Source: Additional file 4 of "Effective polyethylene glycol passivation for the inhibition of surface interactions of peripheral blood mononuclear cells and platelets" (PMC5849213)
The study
The authors coat glass cover slips with a layer of polyethylene glycol (mPEG2000) and film human peripheral blood mononuclear cells (PBMC) on them in serum-free medium, to test how the cells interact with the coated surface. Blood was collected with one of three anticoagulants (citrate, EDTA or heparin); piranha-cleaned glass and albumin-coated glass were comparison surfaces.

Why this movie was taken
It is the example of PBMC from EDTA-treated donor blood on PEG-coated glass. The cells were isolated by density gradient centrifugation, and the preparation also contains residual platelets. Cell suspension was added to a 0.8 mm high chamber and filming began within about 3 min, at 37°C and 5% CO2. Single panel, bright field, 63x oil objective, no stain or fluorescent marker; a cropped section of the camera field. The printed clock runs from 0h3m4s to 1h2m40s, about 4 s per file frame (about 8 s per distinct image). Scale bar 10 µm.

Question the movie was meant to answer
How do the cells behave at this surface over about an hour, in shape and in position?

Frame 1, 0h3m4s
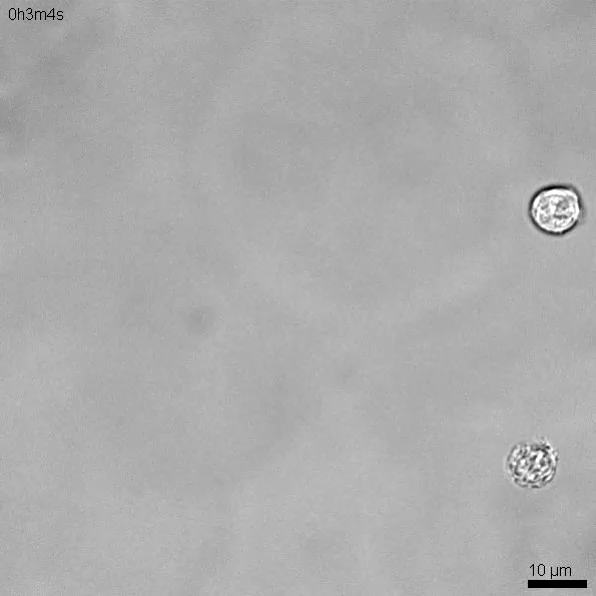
Peripheral blood mononuclear cells, mostly lymphocytes with a minority of monocytes, are settling in serum-free medium onto glass carrying a hydrated PEG layer, and residual platelets may settle with them. In blood these cells stay round, with folded, microvillus-bearing membranes over a contractile actin cortex. To adhere, leukocytes normally engage integrins, which need divalent cations, or other receptors on a surface or its adsorbed proteins, then push out actin-rich lamellipodia and flatten. PEG generally resists protein adsorption, so it should offer few such footholds. The experiment asks whether the cells nonetheless attach, spread or crawl, or stay round and drift. EDTA chelates calcium and magnesium during collection, so donor handling may also matter.

At about 3 min, two cells have arrived and neither has visibly spread: both are rounded and about 8–9 µm across, with no broad lamella. One has a smooth, sharply bounded outline; the other has a rough edge and coarse texture, probably from membrane folds or short protrusions, although a different height relative to focus could contribute. Size and texture alone cannot identify lymphocyte or monocyte. The rest of the surface is almost empty, with faint blurs that may be material still above it. One frame cannot show whether either cell is attached.

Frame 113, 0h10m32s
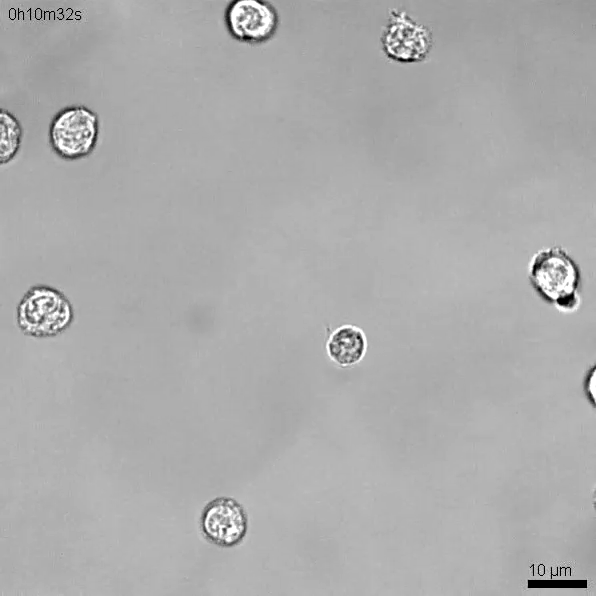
Cells are still sinking onto the PEG layer, and they become active there without taking firm hold. About nine are now wholly or partly in view, some of which first appeared as blurred discs while above the focal plane. Those I can follow stay about 6–9 µm across with no broad lamella, yet shift roughly 9–15 µm over 5–7 min. The shifts are mostly in a similar direction, which favours passive drift in the medium over crawling, though paths vary.

The smooth cell seen at 3 min is probably the one that rounded up after an early projection, turned angular with several projections by about 8 min, and now carries one rounded knob. Its actomyosin cortex is evidently working: actin polymerization could drive the pointed extensions, and cortical pressure a bleb-like knob. Without lasting adhesion, such protrusions would retract rather than spread the cell.

One faint spot noted earlier has stayed fixed, so it is probably not settling material.

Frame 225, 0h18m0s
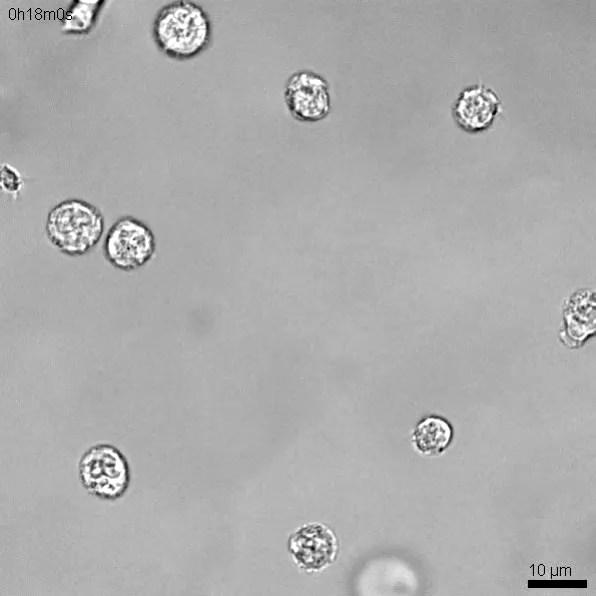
The cells stay mobile and unspread on the PEG layer, and their cortex keeps changing shape without producing a lasting hold. Every cell I can follow moves the same general way, most by about 15–20 µm in 7.5 min, with extremes near 9 and 29 µm. Sharing a direction favours slow flow in the medium over independent crawling. The unequal distances rule out stage drift alone, and could reflect different heights above the surface, brief tethering or some active movement.

The knobbed cell withdraws its projection by about 14 min, then forms a rounded lobe elsewhere by 16–17 min. Another cell loses its spikes, rounds up, puts out a thin process and draws it back. Actin assembly and cortical contraction are probably both active, but too little of this force reaches the surface to flatten the cell.

Two cells have drifted almost into contact, though adhesion between them is not shown. A spiky body about 4–5 µm long, partly in view, may be an activated platelet, and another cell is still settling.

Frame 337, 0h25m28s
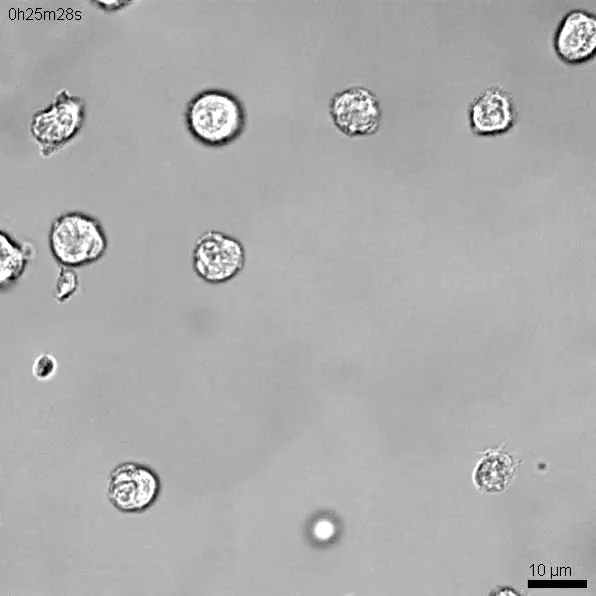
The cells still gain no lasting hold on the PEG layer, but their motion is becoming more individual. Net shifts range from about 2 to 19 µm in 7.5 min, and after about 23 min several cells slip back a little while a neighbour moves on, so steady drift alone no longer explains the paths. Unsteady medium flow, brief tethers or crawling could contribute. The near-touching pair separates within 80 s, arguing against firm adhesion between them.

The most active cell elongates, becomes angular with several projections, compacts, turns two-lobed, then ends with opposing points. It also shifts about 6 µm back against its earlier course in the last 80 s, which may be its own propulsion. A smaller, previously round cell has grown fine spikes, probably actin-supported filopodia.

The 4–5 µm body sends out hair-like processes several micrometres long, then draws them in, strengthening the activated-platelet reading. It now lies against or very near a rounded leukocyte, though binding is unproven. Other cells stay rounded, so cortical activity differs between cells.

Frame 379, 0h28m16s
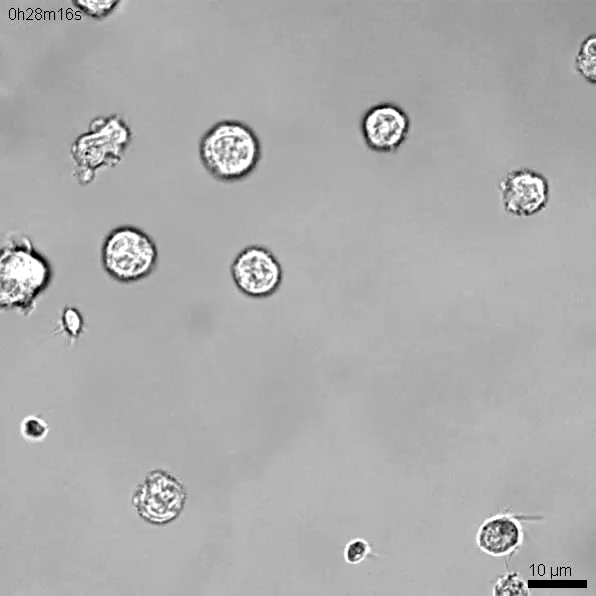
Flow again seems to carry most of the cells, and none has found a hold. Those I can follow move about 5–15 µm in under 3 min in broadly the same direction, still at unequal rates. The most active cell goes about 8 µm the same way as its rounded neighbours, so its earlier backward shift is weak evidence for self-propulsion.

That cell runs through wedge-shaped, elongated, spiny, compact and lobed forms, yet keeps a small knob at its trailing end from about 26 min. This suggests a polarised cortex, perhaps uropod-like, working without grip.

The probable platelet leaves its leukocyte by about 26.4 min, still extending short processes, so no lasting bond formed. Two other bodies, 3–4 µm across, look alternately round and elongated as they move, probably tumbling platelets; one has just settled.

The small spiky cell now carries a straight process about 5 µm long. Its swing in direction within 24 s argues against a tip fixed to the PEG.

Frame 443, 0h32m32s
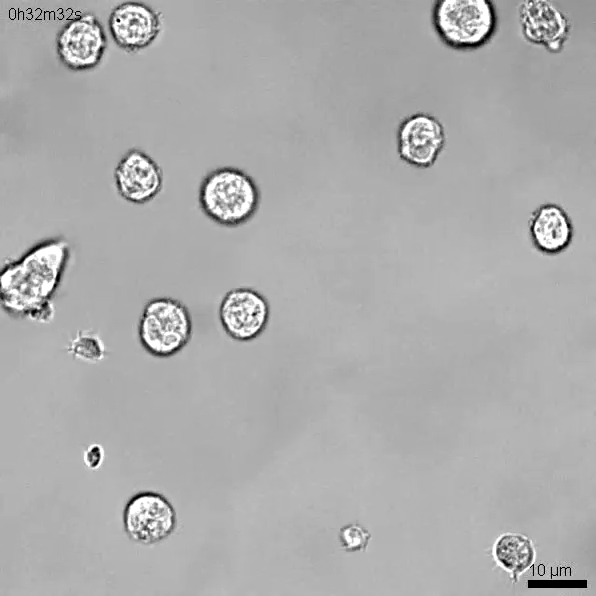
The cells still change shape without gaining a hold, and their polarity proves reversible. The most active cell keeps its trailing knob until about 30.4 min, becomes two-lobed at 31 min and is nearly round by 31.9 min. The uropod-like polarity therefore collapses, probably as cortical tension evens out. An arriving neighbour likewise withdraws a large lobe within 40 s.

The largest cell, perhaps a monocyte, alternates between rounded and wedge-shaped forms and ends as a cone at least 12 µm long, with a small knob on its flank. It changes net position little while most cells move about 4–14 µm. A weak tether or its own propulsion could explain that, but repeated rounding argues against stable spreading.

The spiky platelet passes close to this cell and again separates. One of the two tumbling bodies now bears short spikes all round, suggesting that it too is an activated platelet. The small spiky cell loses its long process within 40 s, so that extension was transient.

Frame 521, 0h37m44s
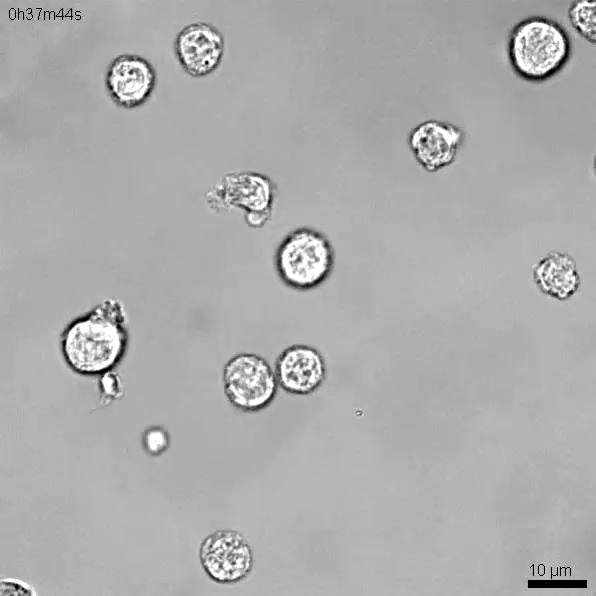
The largest cell, probably a monocyte, now holds a platelet, the first cell-to-cell contact here that looks adhesive. From about 33.3 to 33.7 min fine strands span the 2–3 µm between them, probably the platelet's own filopodia or membrane drawn out under load. The strands are not visible at 33.9 min, but then the monocyte tapers into a tail whose tip meets the platelet by about 34.1 min. The two stay together through the cell's elongation, two-lobed stage and return to a sphere, so chance proximity is unlikely. The monocyte is meanwhile polarised, with thin curved sheets, probably actin-driven ruffles, at the end away from the platelet. The tail may act as a uropod; in T cells the P-selectin receptor PSGL-1 gathers there (PMC3807586), though this movie cannot identify the bond. From 34.3 min the pair moves only about 5 µm while a round neighbour covers about 15 µm. Brief drag or active movement could explain the lag, and no spread lamella forms.

Elsewhere, a round cell roughens, pinches into a dumbbell by 36 min and is one body again within a minute. That argues for a cortical constriction rather than division. Two more cells become lobed, one of them gaining only 2–3 µm net. Slow, partly reversing drift turns into faster shared movement in the second half, again favouring flow.

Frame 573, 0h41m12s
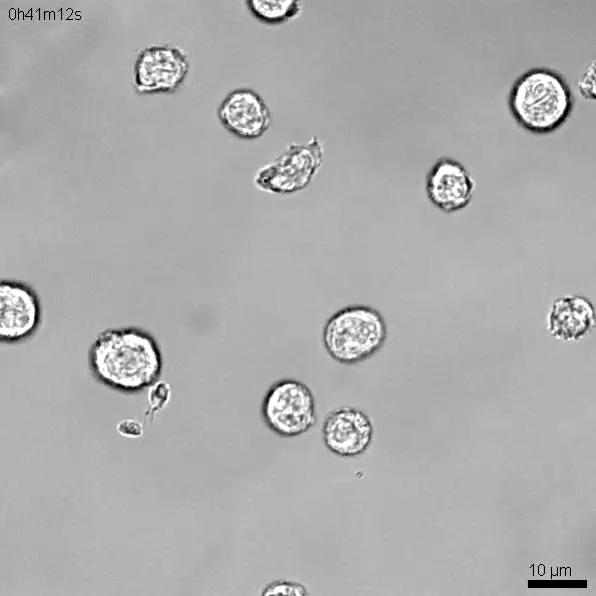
The probable monocyte keeps its platelet through the whole interval, about 7 min since contact began, which strengthens the adhesion reading. The platelet swings around the cell's margin while flipping between compact and spiky forms, so the bond seems flexible or able to slide. Meanwhile the monocyte withdraws its ruffle by 38.3 min and stays rounded. The second probable platelet comes near the first one's extended process, though binding is not shown. By contrast, two touching leukocytes part within about 30 s.

The most active cell pinches into two lobes by 38.8 min. Forty seconds later its main body lies where the smaller lobe was, with a small remnant behind; it rounds up by 40.1 min and elongates again. Cortical contraction probably squeezed cytoplasm through the neck, although rotation could contribute. The cell moves about 9 µm, partly against its neighbours' drift, so some self-propulsion is plausible. Most others move 6–15 µm at differing rates and none visibly spreads, so firm hold on the PEG is still lacking.

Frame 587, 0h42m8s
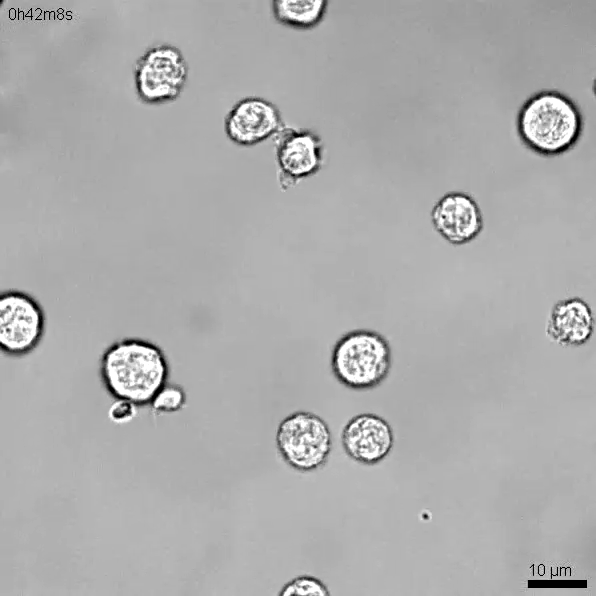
The most active cell again gathers its body at one end. From a crescent about 12 µm long, it compacts by 41.7 min into a body about 7 µm across with a small trailing remnant. It then puts out a short process that meets or overlaps a rounded neighbour by 42 min. Its centre shifts about 2–3 µm against the general drift, which adds modest support for cortical contraction producing its own movement, though the shape change itself accounts for part of the shift. Whether that contact is adhesive is not yet shown.

The probable monocyte stays round and still keeps its first platelet, which blurs briefly at 41.7 min, probably swinging out of focus, then returns with its long process shortened. The second platelet comes up to the monocyte's margin, separates slightly at 42 min and ends touching or nearly so, so any bond is unproven.

Two other leukocytes meet and part again within a minute. Most others drift about 2–6 µm the same way, two barely move, and none spreads on the PEG.

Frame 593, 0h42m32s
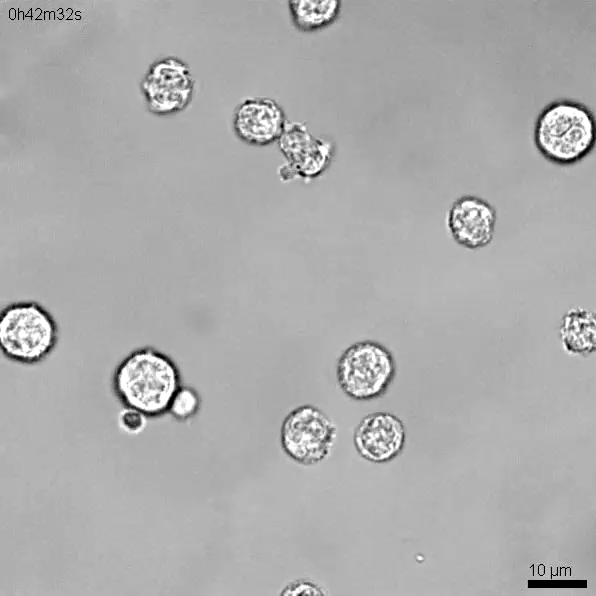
The most active cell reverses its recent compaction: its short process widens by 42.4 min, and the body stretches into it, reaching about 11 µm long while the small trailing remnant persists. Cortical contraction behind a yielding front could push cytoplasm into the new lobe, with actin assembly helping to extend it. The lobe stays beside the rounded neighbour, but a slight gap seems to open and close, so adhesion remains unproven. Both cells shift only about 1 µm while most others drift 2–3 µm; contact, weak surface drag or uneven flow could explain the lag.

The probable monocyte stays round and carries its first platelet along, extending that bond to about 8 min. The platelet's fine processes are no longer distinct and it looks rounder, through retraction or turning out of focus. The second platelet separates by roughly 1 µm, tumbles, then returns to near-contact. It travels about 2 µm with the monocyte, which fits a loose tether but also shared flow. No cell spreads on the PEG.

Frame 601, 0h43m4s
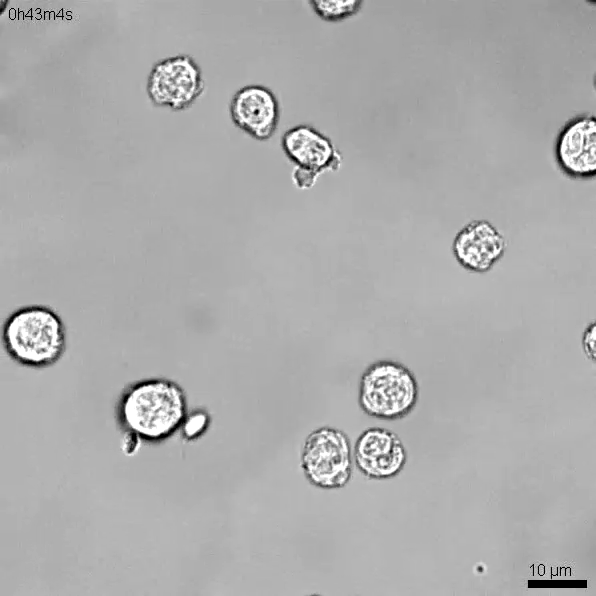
The most active cell contracts again, and its contact with the rounded neighbour proves temporary. By 42.8 min a gap has opened. By 43 min the cell's stretched front has gathered into a smooth oval about 8–9 µm long, with the trailing remnant still attached and a second small process at the same end. Cortical contraction probably drew cytoplasm into the main body. The neighbour loses its rough rim and becomes teardrop-shaped, tapering toward the active cell. It moves almost 2 µm against the general drift, so retraction or local flow could both contribute to the parting.

The probable monocyte stays round and travels 4–5 µm, and both platelets cover about the same distance, although the second one separates by 1–2 µm before returning. The nearest leukocyte moves only about 1.5 µm, which favours loose tethers, but cells farther away match the trio's speed, so uneven flow remains possible. Both platelets change from round to narrow profiles, suggesting tumbling discs, so their shape change on activation may be incomplete. No cell spreads on the PEG.

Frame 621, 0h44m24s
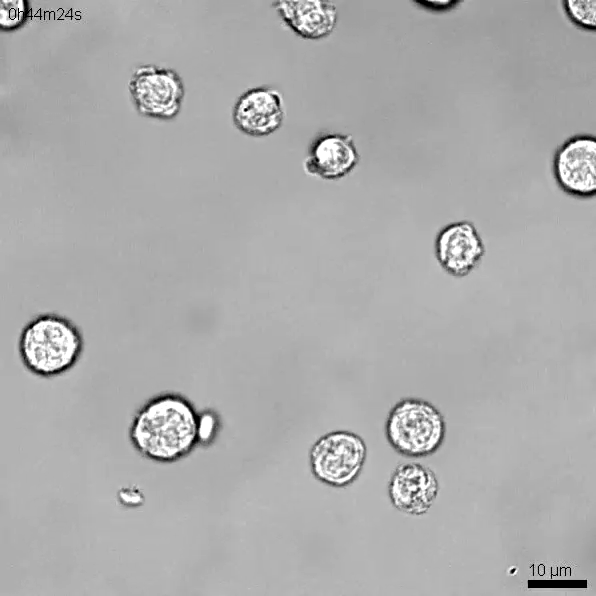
The probable monocyte loses the later of its two platelets, so that looser association was weak or never a bond. That platelet is clear of the margin by 43.3–43.5 min and ends about 6–7 µm away. The other leaves a 1–2 µm gap at about 43.7–43.9 min, then returns to contact as it tumbles. Each platelet keeps to its own side of the cell as they part, so the one that stays is most likely the original, long-lasting partner. Its return fits a flexible tether, though a chance re-encounter is possible.

A previously round leukocyte grows a pointed tail about 4–5 µm long by 43.6 min and withdraws it by 44.1 min. It shifts about 3 µm away from the tail, against most neighbours, which fits uropod-like contraction with brief traction. Two other leukocytes go the same way, however, so local flow remains possible.

The most active cell draws its stretched body into a sphere about 7 µm across, leaving a small knob. Three clustered leukocytes shift partners without staying joined, and none spreads on the PEG.

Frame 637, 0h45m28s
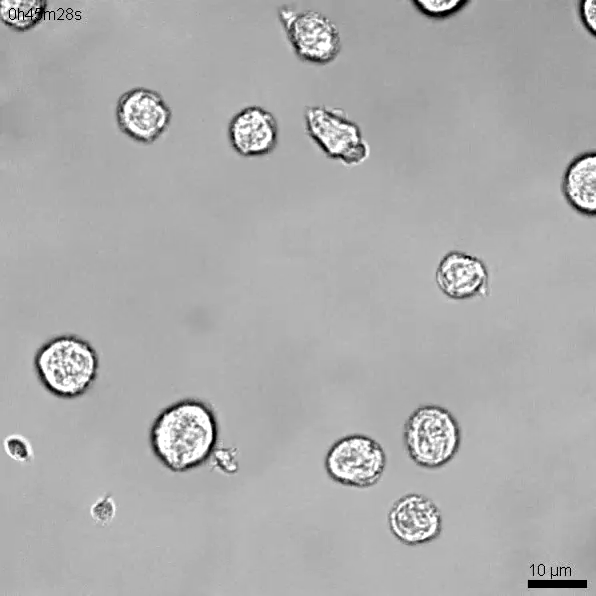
The most active cell polarises again but swivels as it does so, evidence that it has little fixed grip on the PEG. Its knob and the small process opposite both seem to turn roughly a quarter turn or more, suggesting whole-cell rotation. The process then widens and the body stretches to about 13 µm, probably through actin assembly and cortical squeezing. Its centre shifts nearly 4 µm against the neighbours' 3–5 µm drift; elongation explains part of this, but some self-propulsion is plausible.

The monocyte's retained platelet tumbles, shows fine processes again and moves around the margin while staying in contact or nearly so, supporting a flexible tether. The renewed spikes weaken the earlier doubt about its activation. The lost platelet ends about 10 µm from the monocyte, travelling the opposite way, so that parting is clear. A third probable platelet drifts in.

One other leukocyte extends a point and is round again by 45.1 min, within about half a minute. A second draws in a bristly lobe by 45.2 min but regrows a pointed process by the end, so its protrusion resumes. The pair still touching in the cluster separates by 44.7 min. None spreads.

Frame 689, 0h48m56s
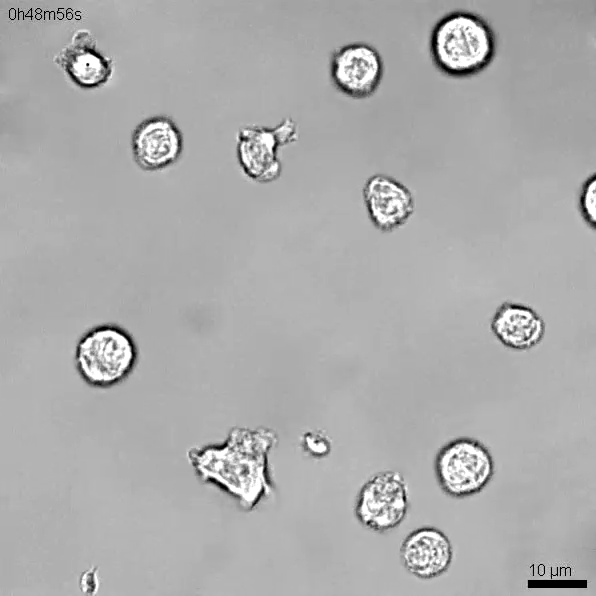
The probable monocyte abruptly breaks its long rounded phase and throws out ruffles, with broad actin-driven sheets the likely cause. It is a sphere about 10–11 µm across at 47.9 min, irregular and lobed 32 s later, and by 48.9 min angular, about 14–15 µm wide, with ragged sheets and pointed corners. Losing its thick dark rim suggests partial flattening, but it keeps travelling, at rates its neighbours approach, so this is not yet firm spreading on the PEG.

Its platelet drifts off from about 46.5 min, still bearing several fine processes. At 47.9 min one of these appears to span the roughly 3 µm gap to the cell's margin, recalling the strands seen when they first met at about 33 min. It could be a lingering tether or a filopodium merely pointing that way. By the end they are about 5 µm apart with no strand visible.

Activity also changes hands. The most active cell compacts, is nearly round by 47.2 min and moves about 14 µm with the drift. Its formerly round neighbour draws back an early process, later grows a forked one and shifts only about 4 µm. An arriving leukocyte ruffles too.

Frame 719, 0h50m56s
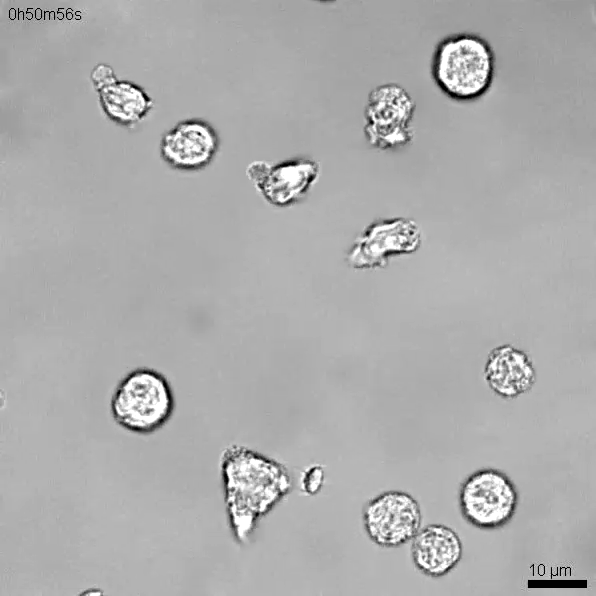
The probable monocyte's flattening proves to be a brief burst. It gathers in its ragged sheets, is a compact body with a few thin processes by 49.6 min, and is bean-shaped with a dark rim at 50 min. It then ruffles again and ends as a wedge about 16 µm long, with a tapered tail. Actin sheets and cortical contraction are probably alternating without enough traction to hold a spread shape. It shifts about 5 µm while its rounded neighbour goes about 10; drag is possible, but two other leukocytes move only 2–3 µm. The nearby platelet shows several hair-like processes at 50.5 min, then a smoother oval profile, and its gap from the monocyte narrows to about 2 µm without clear reattachment.

Shape activity now involves more cells. Two formerly rounded leukocytes become lobed or elongated, while another extends a process by 49.2 min and is round again at the end. The forked cell and the recent arrival each finish with a rounded knob at one end, a uropod-like polarity. None holds a stable spread.

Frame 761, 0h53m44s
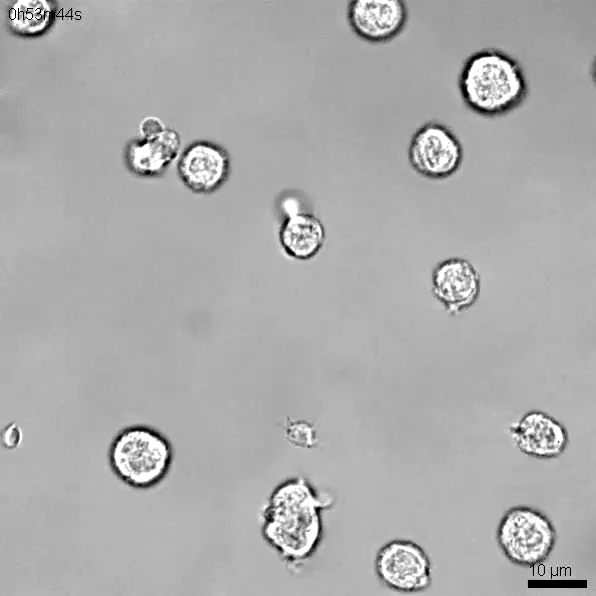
Shape activity is again passing between cells, and what polarises does not stay polarised. The lobed leukocyte nearest the largest round cell becomes a sphere by 51.9 min and stays so. A neighbour rounds by 52.8 min but then grows a short tail. A central knobbed cell bears a smooth, clear bulge at 52.4 min, probably a pressure-driven bleb, bends into two lobes, and becomes a sphere with an out-of-focus knob, suggesting that a protrusion projects away from the PEG.

Another leukocyte keeps its knob, but the knob swings around, about a quarter turn in the last 30 s, so the cell probably swivels without a fixed grip. It touches a round neighbour for about a minute, then a gap reopens.

The probable monocyte compacts by 51.9 min and ruffles again, travelling about 9 µm, within the others' 5–14 µm. Its former platelet moves about 8 µm the opposite way and ends spiky, about 5 µm away, arguing against a lasting tether. None spreads stably.

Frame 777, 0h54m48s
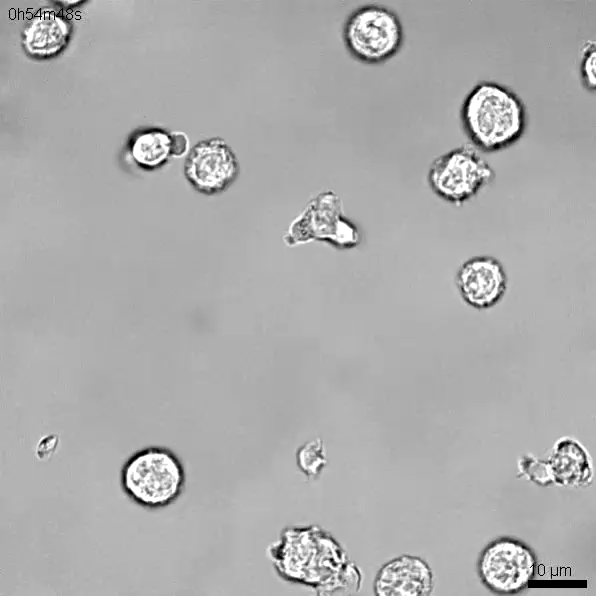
The central knobbed cell leaves its rounded state within 16 s, extending into a 13–14 µm spindle with a knob at each end. By 54.5 min it has pushed out a side lobe, and it ends three-armed. Several protrusive sites are apparently competing, probably through local actin assembly and cortical squeezing, with no single front winning. The knob that had been out of focus is replaced by an in-focus process, consistent with a projection swinging down toward the PEG.

A second knobbed cell rounds to about 7 µm while its smooth, clear knob swings roughly a quarter turn toward its roughened neighbour, again suggesting a swivel. A third cell enlarges its bristly process into a necked lobe, and a fourth withdraws its tail.

The probable monocyte broadens its ruffles yet travels about 7 µm, while its neighbours move about 3–7 µm, so the sheets still hold nothing firmly. Its former platelet falls farther behind, loses most of its fine spikes and probably tumbles. A smoother platelet alternates between round and narrow profiles, like a tumbling disc.

